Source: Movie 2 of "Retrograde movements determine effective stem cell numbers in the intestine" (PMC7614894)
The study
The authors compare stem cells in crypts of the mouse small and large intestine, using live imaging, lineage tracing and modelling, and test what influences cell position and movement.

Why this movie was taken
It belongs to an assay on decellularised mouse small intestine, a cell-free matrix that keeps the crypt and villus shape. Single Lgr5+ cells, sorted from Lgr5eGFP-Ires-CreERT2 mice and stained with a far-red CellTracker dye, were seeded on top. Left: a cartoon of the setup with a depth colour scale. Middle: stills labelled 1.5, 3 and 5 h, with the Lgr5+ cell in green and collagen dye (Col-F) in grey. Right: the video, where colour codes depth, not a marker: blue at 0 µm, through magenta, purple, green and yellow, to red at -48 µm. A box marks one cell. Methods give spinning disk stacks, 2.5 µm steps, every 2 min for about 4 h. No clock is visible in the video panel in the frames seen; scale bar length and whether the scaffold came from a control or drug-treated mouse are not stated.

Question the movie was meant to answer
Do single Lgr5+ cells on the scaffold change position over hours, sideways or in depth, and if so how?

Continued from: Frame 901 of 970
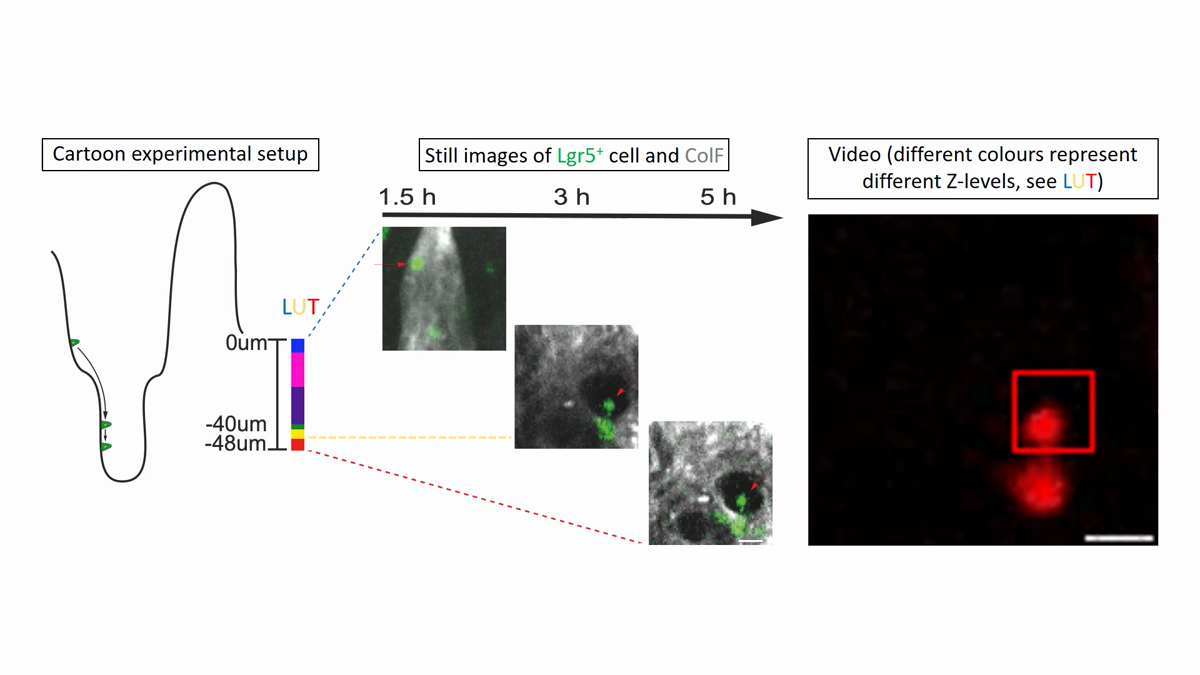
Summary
Sorted Lgr5+ cells on a cell-free scaffold have no Paneth cells, stroma or epithelial flow to push them, so movement must come from crawling, matrix cues or passive forces. The video has no clock and shows 60 distinct time points, each held for about 15 frames; if they span the stated 4 h evenly, each is about 4 min. At the shallow level (frames 1–303) the tracked cell moves in steps and pauses while neighbours go different ways; frame 47 matches the 1.5 h still on a villus wall. It runs toward a central cell in frames 245–289. At frame 305 the whole view switches about 40 µm deeper, and the boxed cell sits beside a lumpy mass. From frame 321 the level is that assigned to 3 h, in a crypt opening; the cell slides half a diameter by frame 365, then slows. The deepest level (frames 517–970, assigned to 5 h) shows it parked, while its neck to the mass thins and returns; nothing new appears after frame 895. Actomyosin, integrins and cadherins probably drive these changes, but none is labelled.

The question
Partly. Sideways movement is clear: the boxed cell shifts in steps in frames 1–77 and 245–289, and neighbours moving differently argue against simple scaffold drift. In the crypt it moves half a diameter in frames 321–365, then stays nearly still; against a fixed collagen spot it also hardly moves between the 3 h and 5 h stills. Descent is not seen. At frame 305 the box appears about 40 µm deeper and two cell diameters to the side in one time point, with no level in between, so identity rests on the authors' tracking. At that switch the margin cell stays nearly in place and a small cell lies where the central neighbour was. Either several cells came down together, which would favour settling, or different cells are being shown. The stills, with villus first and crypt openings later, do support a deeper final position. The later step to -48 µm is small enough to sample the same cell. Active crawling fits the sideways motion; gravity, fluid flow and matrix guidance remain possible causes of descent.

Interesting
First, the tracked cell alternates pauses with quick steps. It hardly moves over nine time points (frames 93–229), then covers about two diameters in the next four. Lone stem cells may repeatedly lose and rebuild polarity or grip. I am fairly confident of the pattern, not of the cause, and it is one chosen cell: in the study's companion movie most sorted Lgr5+ cells hardly move over 4.75 h and only a few travel far. Many tracks with an actin reporter, with and without myosin or integrin inhibition, would test this.

Second, the tracked cell stays beside the mass from frame 305 on, though their neck repeatedly thins and returns. In the stills the mass lies over the collagen wall at the rim, not in the opening, so the two are not simply packed in one crypt. Intermittent adhesion would fit, but so would a cell held by the crypt wall near an anchored neighbour. My confidence is low. E-cadherin imaging or blocking, and scaffolds with wider crypts, would separate these.

Third, a small cell approaches the pair (mainly frames 395–653) while the tracked cell stays put. It could be drawn by neighbours or funnelled by shape. Its approach is fairly clear, its cause and fate are not. Comparing many tracks toward occupied and empty crypts, with dead cells or beads as passive controls, would test attraction.

